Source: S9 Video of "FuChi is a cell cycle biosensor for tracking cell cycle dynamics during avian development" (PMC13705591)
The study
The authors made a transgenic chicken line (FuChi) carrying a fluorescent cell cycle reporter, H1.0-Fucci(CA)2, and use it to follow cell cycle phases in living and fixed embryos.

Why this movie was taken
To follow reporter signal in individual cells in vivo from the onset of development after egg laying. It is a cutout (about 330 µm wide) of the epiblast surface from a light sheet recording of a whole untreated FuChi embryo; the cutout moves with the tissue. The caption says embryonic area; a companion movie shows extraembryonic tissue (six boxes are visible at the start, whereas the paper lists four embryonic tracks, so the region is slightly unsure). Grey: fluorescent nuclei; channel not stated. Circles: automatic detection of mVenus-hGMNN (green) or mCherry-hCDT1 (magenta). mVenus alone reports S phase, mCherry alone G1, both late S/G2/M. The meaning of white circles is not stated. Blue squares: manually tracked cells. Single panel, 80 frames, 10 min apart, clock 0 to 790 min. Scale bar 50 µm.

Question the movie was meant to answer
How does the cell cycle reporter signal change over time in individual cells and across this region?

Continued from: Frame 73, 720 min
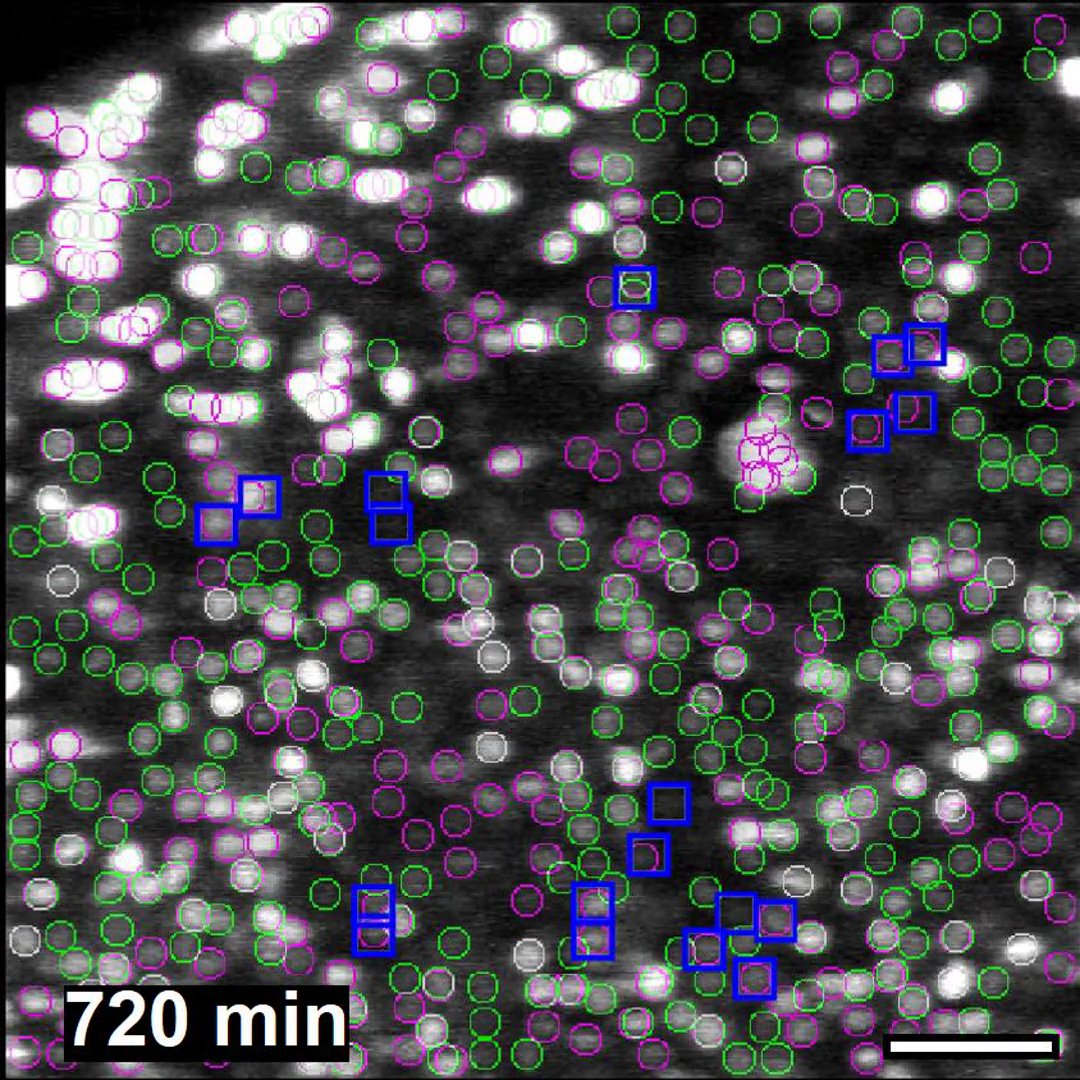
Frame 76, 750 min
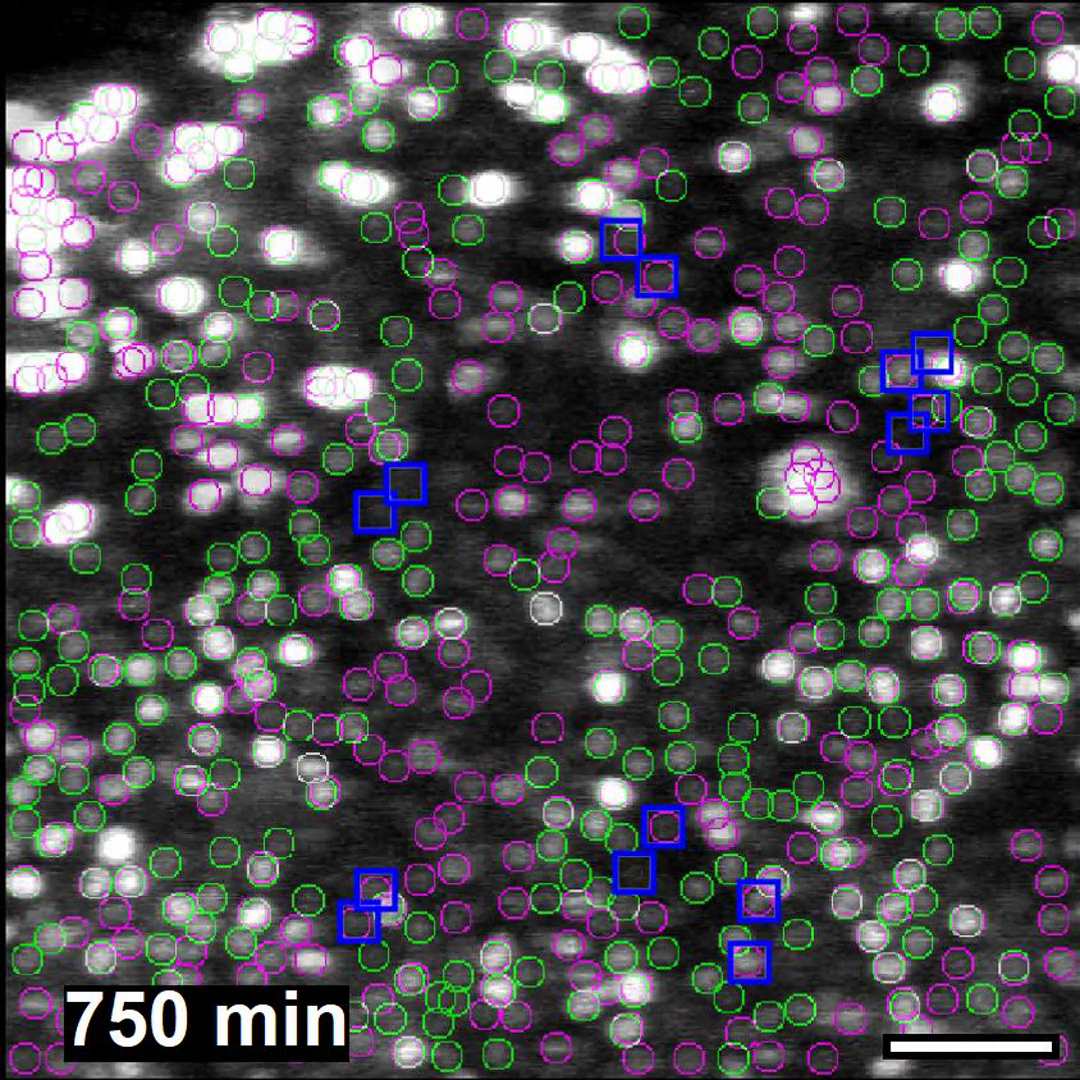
The last tracked first-generation cell has completed its second mitosis, so all ten daughters followed this far have divided twice. The upper-left daughter, already dim at 720 min, keeps only a faint mVenus detection at 730, is two undetected nuclei by 740, and both sisters carry mCherry-hCDT1 without mVenus by 750, about 15 µm apart. mVenus lingering until just before the split fits geminin surviving until APC/C acts late in mitosis. The cycle took about 8.5 h, so this late second division mainly reflects a late first one.

The brighter left sister's daughters brighten strongly by 730 and remain bright with mCherry after their tracking ends, as expected when G1 nuclei rebuild hCDT1. Their cousins still show neither reporter and stay about 10–13 µm apart. Low hCDT1 inherited from their dim mother is probably the cause, so mCherry absence alone cannot exclude G1.

In one lower-right pair, the mCherry detection has switched between sisters, more like threshold flicker than S entry. Around them, mCherry-only cells increase centrally, while very bright nuclei, many with both reporters, crowd the upper left, where the blastoderm rim now crosses the corner of the field.

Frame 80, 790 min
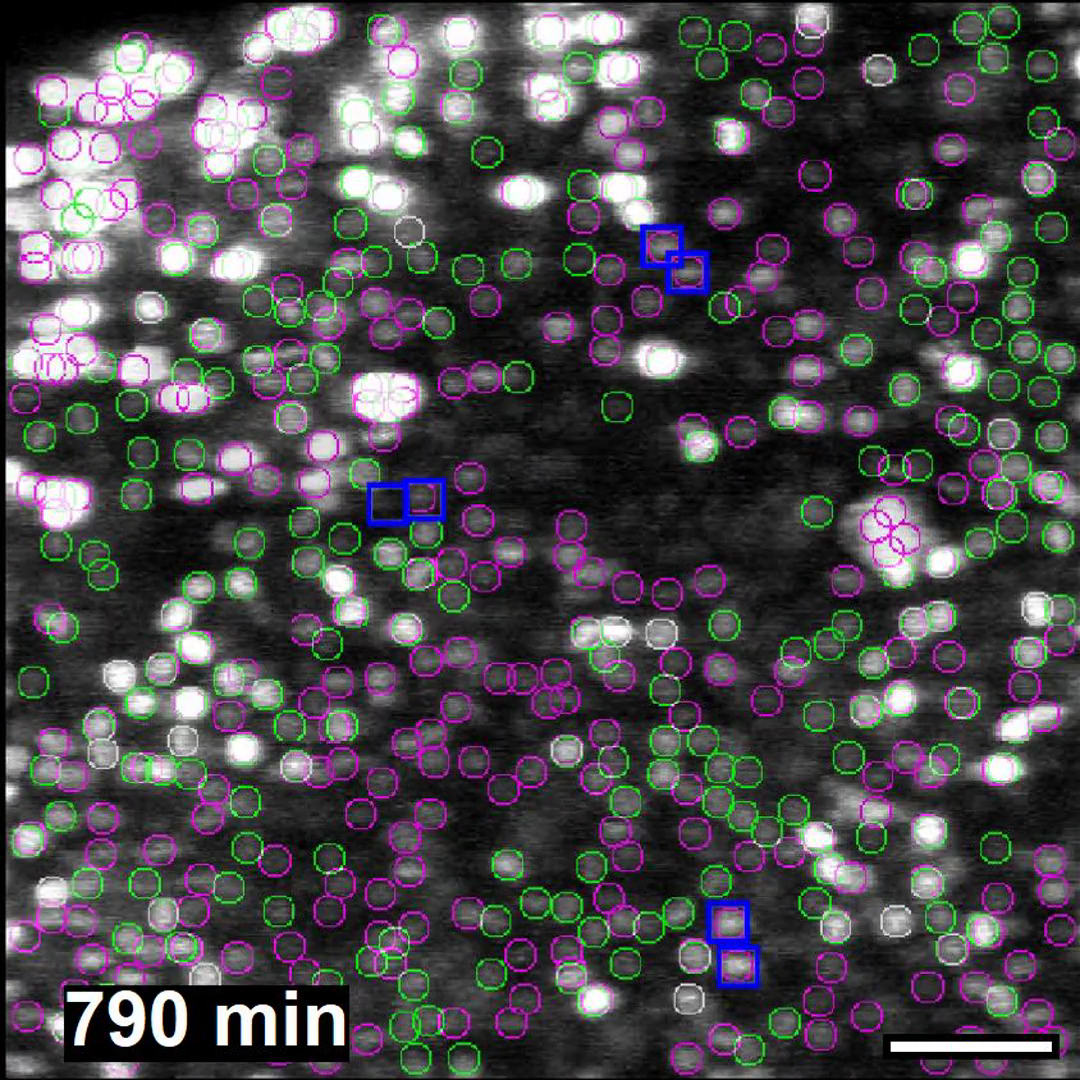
The last tracked daughters are in early G1 as the recording ends, with mCherry-hCDT1 present and geminin kept low by APC/C-Cdh1. The upper-left family's youngest sisters regain and keep mCherry, and the remaining lower-right pair stays bright with it. Both left cousins that lacked either reporter show faint mCherry by 760 min, although detection flickers and only one has it at 790. This supports my reading that they were G1 cells with low inherited hCDT1. Sister spacing does not only grow: the lower-right pair closes from about 19 to 14 µm. No tracked second-generation cell clearly gains mVenus; most tracks simply end, so this G1 cannot be timed.

Around them, mCherry-only nuclei become more numerous in the lower centre, consistent with more divisions, though weak detections contribute. Above the left pair, a bright cell fades abruptly by 790, possibly entering mitosis. Along the blastoderm rim in the upper left, crowded bright nuclei carry mCherry, some with mVenus and many apparently without. Extreme edge cells elsewhere show no mitotic or BrdU labelling (PMC9490332), so some here may have left the cycle rather than lag behind; saturation and overlap leave this a guess.

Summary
FuChi reads two degradation switches: CUL4-DDB1 destroys mCherry-hCDT1 in S phase, and APC/C-Cdh1 destroys mVenus-hGMNN from mitotic exit through G1. The field matches the box near the blastoderm rim in the study's position movie, so it is probably extraembryonic despite its caption. At 0 min cells were mixed in phase, with few in G1 and most tracked cells carrying both reporters (late S/G2/M). All six tracked cells divided between about 140 and 230 min, their nuclei dimming first, probably as nuclear envelope breakdown dispersed the reporters. Daughters carried mCherry alone, then lost it between about 240 and 360 min. After a dark gap, mVenus appeared between 310 and 510 min, faintly in some cells. From about 540 min most regained mCherry and brightened. All ten daughters followed far enough divided again by 740 min, about 8–9.5 h after the first division, and most granddaughters showed mCherry alone. Divisions formed a loose, uneven wave: centre and right generally led, while cells toward the rim stayed bright, many with both reporters.

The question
The movie answers clearly for the ordered signal changes in tracked cells, but only partly for the region. Individual cells go from both reporters (0 min), through division, to mCherry alone (220), mVenus alone (420), both again (610), and a second mCherry state (790). Across the sheet, mCherry-only cells rise from about a dozen at 30 min to roughly 190 at 340, dip to about 140 at 570 when mVenus-only cells peak, and reach about 280 by 760–790, always among cells in other phases. Precise phase lengths remain uncertain, because detections flicker near threshold, some tracks end early, and separate reporter intensities are not shown.

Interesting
1. Tracked daughters show a dark gap of about 50–180 min between mCherry loss and lasting mVenus detection. Geminin probably accumulates slowly after S entry, so mVenus may mark S onset late. I am confident of the gap, moderately of its cause; an EdU pulse or PCNA reporter would test it.

2. The first both-reporter phase lasted at least 2 h, and over 3 h in one cell, versus roughly 80–90 min in one clearly followed daughter. Cooling may hold cells in G2, loosely aligning their release. Blastoderms stored at 12 °C are reported to arrest at G2/M with raised WEE1 (PMC9033001), but this embryo's storage is not stated here, so the link is tentative; varying egg storage or inhibiting WEE1 before FuChi imaging would test it.

3. Bright nuclei thin out away from the rim but crowd toward it, covering about 5% of the rimward corner at the start and 18% at the end, many finally with mCherry alone. Extreme edge cells elsewhere show no mitotic or BrdU labelling (PMC9490332), so some may leave the cycle in G1 or G2. This is a guess, because crowding also raises brightness; EdU and phospho-H3 along the rim would test it.

